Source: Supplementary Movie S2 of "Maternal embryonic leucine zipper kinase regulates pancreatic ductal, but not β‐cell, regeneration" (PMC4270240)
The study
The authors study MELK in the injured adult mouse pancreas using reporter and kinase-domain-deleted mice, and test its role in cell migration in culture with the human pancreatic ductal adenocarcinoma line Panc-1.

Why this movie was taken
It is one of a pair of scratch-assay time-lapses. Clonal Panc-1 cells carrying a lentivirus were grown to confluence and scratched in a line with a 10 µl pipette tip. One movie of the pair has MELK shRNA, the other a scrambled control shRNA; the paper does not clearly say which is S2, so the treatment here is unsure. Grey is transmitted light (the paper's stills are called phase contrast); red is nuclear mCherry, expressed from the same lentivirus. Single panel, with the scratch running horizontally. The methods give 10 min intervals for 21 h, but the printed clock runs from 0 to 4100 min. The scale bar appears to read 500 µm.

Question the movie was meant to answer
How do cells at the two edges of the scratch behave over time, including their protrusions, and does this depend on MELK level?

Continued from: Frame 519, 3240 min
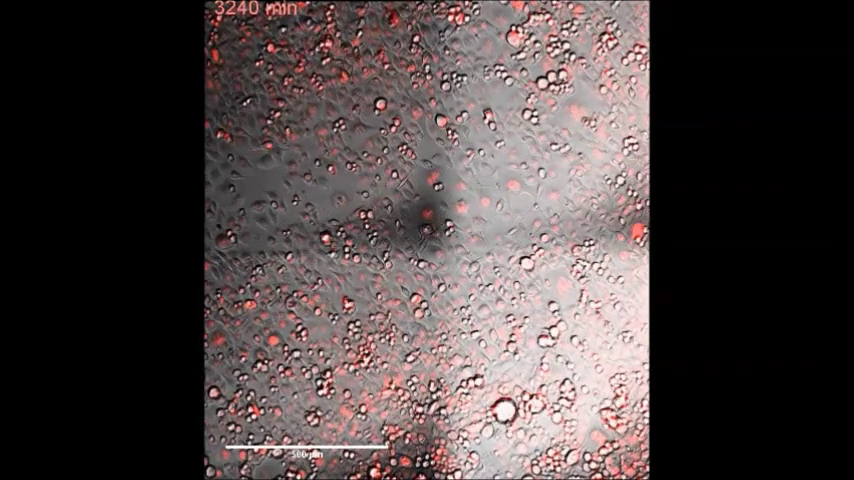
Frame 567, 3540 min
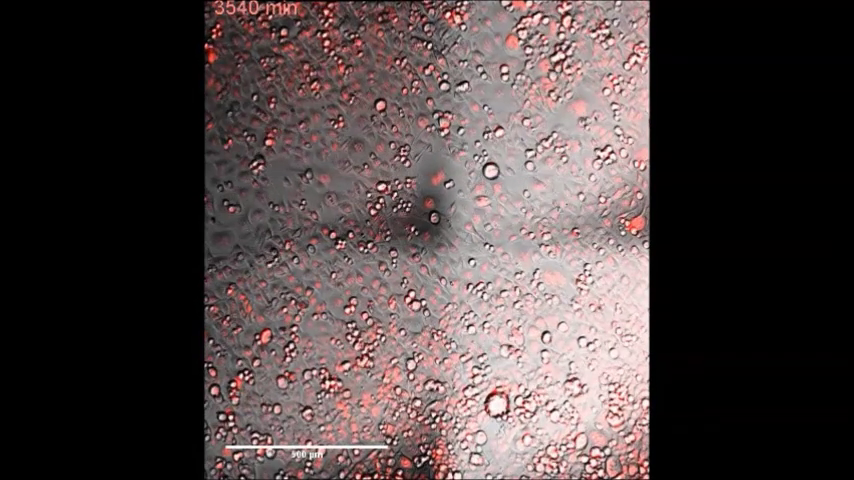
The cells in the gap are now mostly rearranging and rounding up rather than advancing, and spindle-shaped cells bridge the sheets around open patches that persist. One large mCherry-positive cell in mid-gap creeps only some 30 µm in 200 min while flat. It then pulls its margins into a thin, refractile strip over 100 µm long by about 3475 min, and by 3490 min a round body about 50 µm wide sits at one end of where the strip lay. The cell has therefore retracted its edges and released its adhesions within about half an hour, as in mitotic entry. It is still single at 3540 min, too early to judge mitosis.

Another gap cell is round by 3340 min and remains undivided 200 min later, and a large rounded cell at the upper front stays single for the whole five hours. Slow mitosis, arrest and detachment remain possible for both, but neither adds daughters to the gap. The giant rounded cell, single for nearly 21 h, drifts another 30 µm or so, consistent with weak attachment. Small rounded cells also gather in mid-gap, so crowding there need not mean attached cells are closing it.

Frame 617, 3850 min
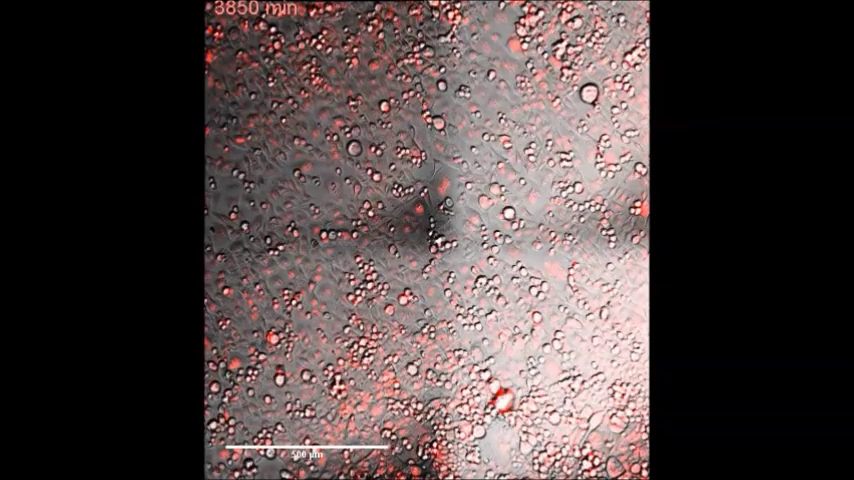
Large cells in the gap attempt to divide, and at least one probably fails. The roughly 50 µm mid-gap cell becomes oval at 3590 min and two touching lobes by 3625 min, but is a single round body again by 3640 min and flattens by about 3690 min with two mCherry signals some 30 µm apart. That repeats the sequence near 2700-2800 min and fits a furrow that forms and then regresses, leaving one binucleate cell; late, overlapping daughters are not excluded. The rounded cell beside it is not its sister: it is a flat positive neighbour that rounds up by 3625 min, lengthens near 3740 min and is replaced by a flat and a rounded positive cell by about 3825 min, a more convincing division.

A large, flat positive cell in the upper sheet rounds almost in place between about 3725 and 3750 min and stays single. The gap cell round since 3340 min is gone by 3640 min, with only small bodies near its place, through fragmentation or detachment.

The giant rounded cell, single for about 26 h, is still smooth at 3825 min, then becomes smaller and irregular with intense mCherry by 3850 min. Blebbing death, an attempted division and forceful contraction would look alike at this moment. Open patches still persist between the sheets.

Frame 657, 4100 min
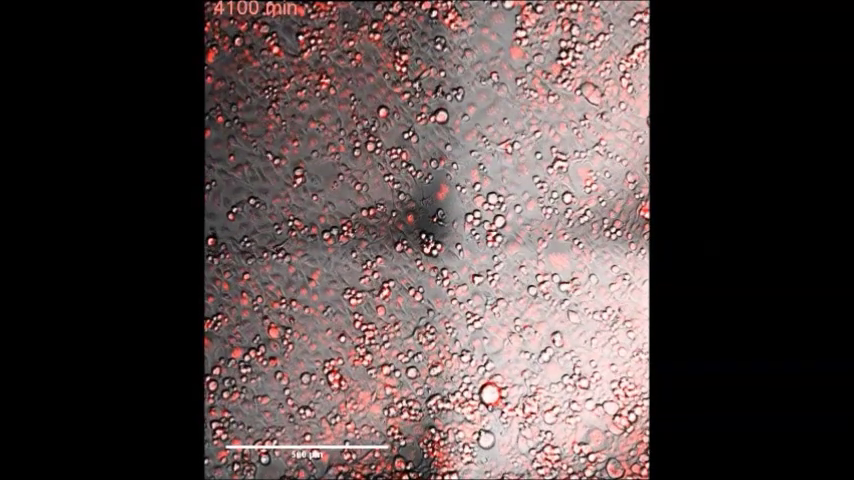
By the end of the movie the sheets are joined by spindle cells and scattered flat cells, and the lane has broken into smooth patches at most about 60 µm in radius. Some surround very large mCherry-positive nuclei and are probably the thin bodies of giant cells rather than bare dish, so closure is slow and its completeness is uncertain. Flat positive cells in mid-gap shift only about 15-40 µm in 250 min, while rounded cells gather around them, more likely collecting loosely than migrating in.

Large rounded cells again diverge. The one deep in the upper sheet stays round until about 3950 min, contorts by 3975 min, is lobed at 4000 min and a single body again by 4025 min, then flattens into one outlined, pointed shape with two adjoining mCherry patches. It was therefore viable, and failed cytokinesis is likelier than simple slippage. Another, nearer the gap, becomes lobed by 3900 min and is replaced by smaller rounded bodies; division or fragmentation remains open.

The giant cell draws out into a lumpy body about 120 µm long by 3860 min, then pulls itself back to a smooth sphere by 3950 min. Such recovery suggests a living, contractile cell, perhaps after an abortive division, although swelling during death is also possible.

With treatment unsure, none of this can be attributed to MELK level without the paired movie.

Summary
Panc-1 cells close the scratch by loose, multi-step migration. Cells beside the free space enter it, leaders break away, and followers refill the front. The gap is about 1 mm wide at 0 min, and cells jut from the upper margin by 60-100 min. Each sheet then advances at roughly 10 µm/h, sometimes 15. By 1080 min single cells and pairs lead both sheets. From about 860 min some carry processes over 100 µm long, which are mostly tails left behind by moving cells. Scouts can crawl at 30-50 µm/h but often turn along the gap, stall or retreat, so net closure is slower than cell speed. The margins are about 0.4-0.45 mm apart at 1600 min, and cells from both edges intermingle by 2290 min. Cells link the sheets by 3240 min; smooth patches remain at 4100 min, some probably the thin bodies of giant cells. Large cells round up from about 560 min onward, and then divide, apparently fail to divide, reattach or stay round. Rac-driven protrusion, integrin grip and myosin contraction probably power the migration; none is labelled. Division adds cells, with one probable case at the upper front by 550 min and several between 2290 and 2510 min, but the advance comes mainly from movement and spreading.

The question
This movie answers the question partly. It shows how edge cells behave: ragged advance and scouts leaving the sheets (1080 min), long tails stretching and releasing (860-1600 min), mixing of cells from both edges (2290-2440 min) and linkage with slow, patchy closure (3240-4100 min). Fine lamellipodia are barely resolved.

It does not by itself show whether behaviour depends on MELK. The paired movie, with a scratch of similar width and the same printed clock, is bridged by about 1500-1600 min, while this one is still 0.4-0.45 mm open. The two wells therefore differ clearly, but they are single wells, their densities differ, and which one has MELK shRNA is unsure; mCherry reports only the lentivirus. Rates rely on the printed clock; if the movie really spans 21 h, true speeds would be about threefold higher.

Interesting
1. Failed division may create or enlarge giant cells. One large cell rounds up, becomes two-lobed by 2710 min, then flattens with a two-part mCherry signal; another repeats this between 3590 and 3690 min, and a third between 3975 and 4100 min. I am moderately sure of cytokinesis failure. Giant cells with large or lobed nuclei are already present at 0 min, so the scratch did not cause them all. In ovarian cancer organoids, giant cells also arise by nuclear division without cytokinesis (PMC9957731), and human MELK moves to the cell cortex at anaphase onset (PMC11443572), so whether MELK level affects these failures is worth testing. Live chromatin and membrane markers, plus a death dye, would also explain the cell that stays round for about 30 h by the clock.

2. Directional persistence probably limits closure more than speed. I am fairly confident for the tracked scouts, but they are few. Slow rear release may contribute, because two scouts moved 100 µm or more while their tail tips stayed fixed. Automated nuclear tracking could compare speed, persistence and neighbour contact; perturbing Rac, adhesion turnover or junctions would test the cause.

3. Many rounded cells persist and move with the front while clumps farther back stay put. They may be carried by flat cells beneath, and at least one isolated cell respreads, so some are viable. I am moderately sure of passive transport. Confocal side views, viability dye and gentle washing before imaging would test this and show whether their removal changes closure.

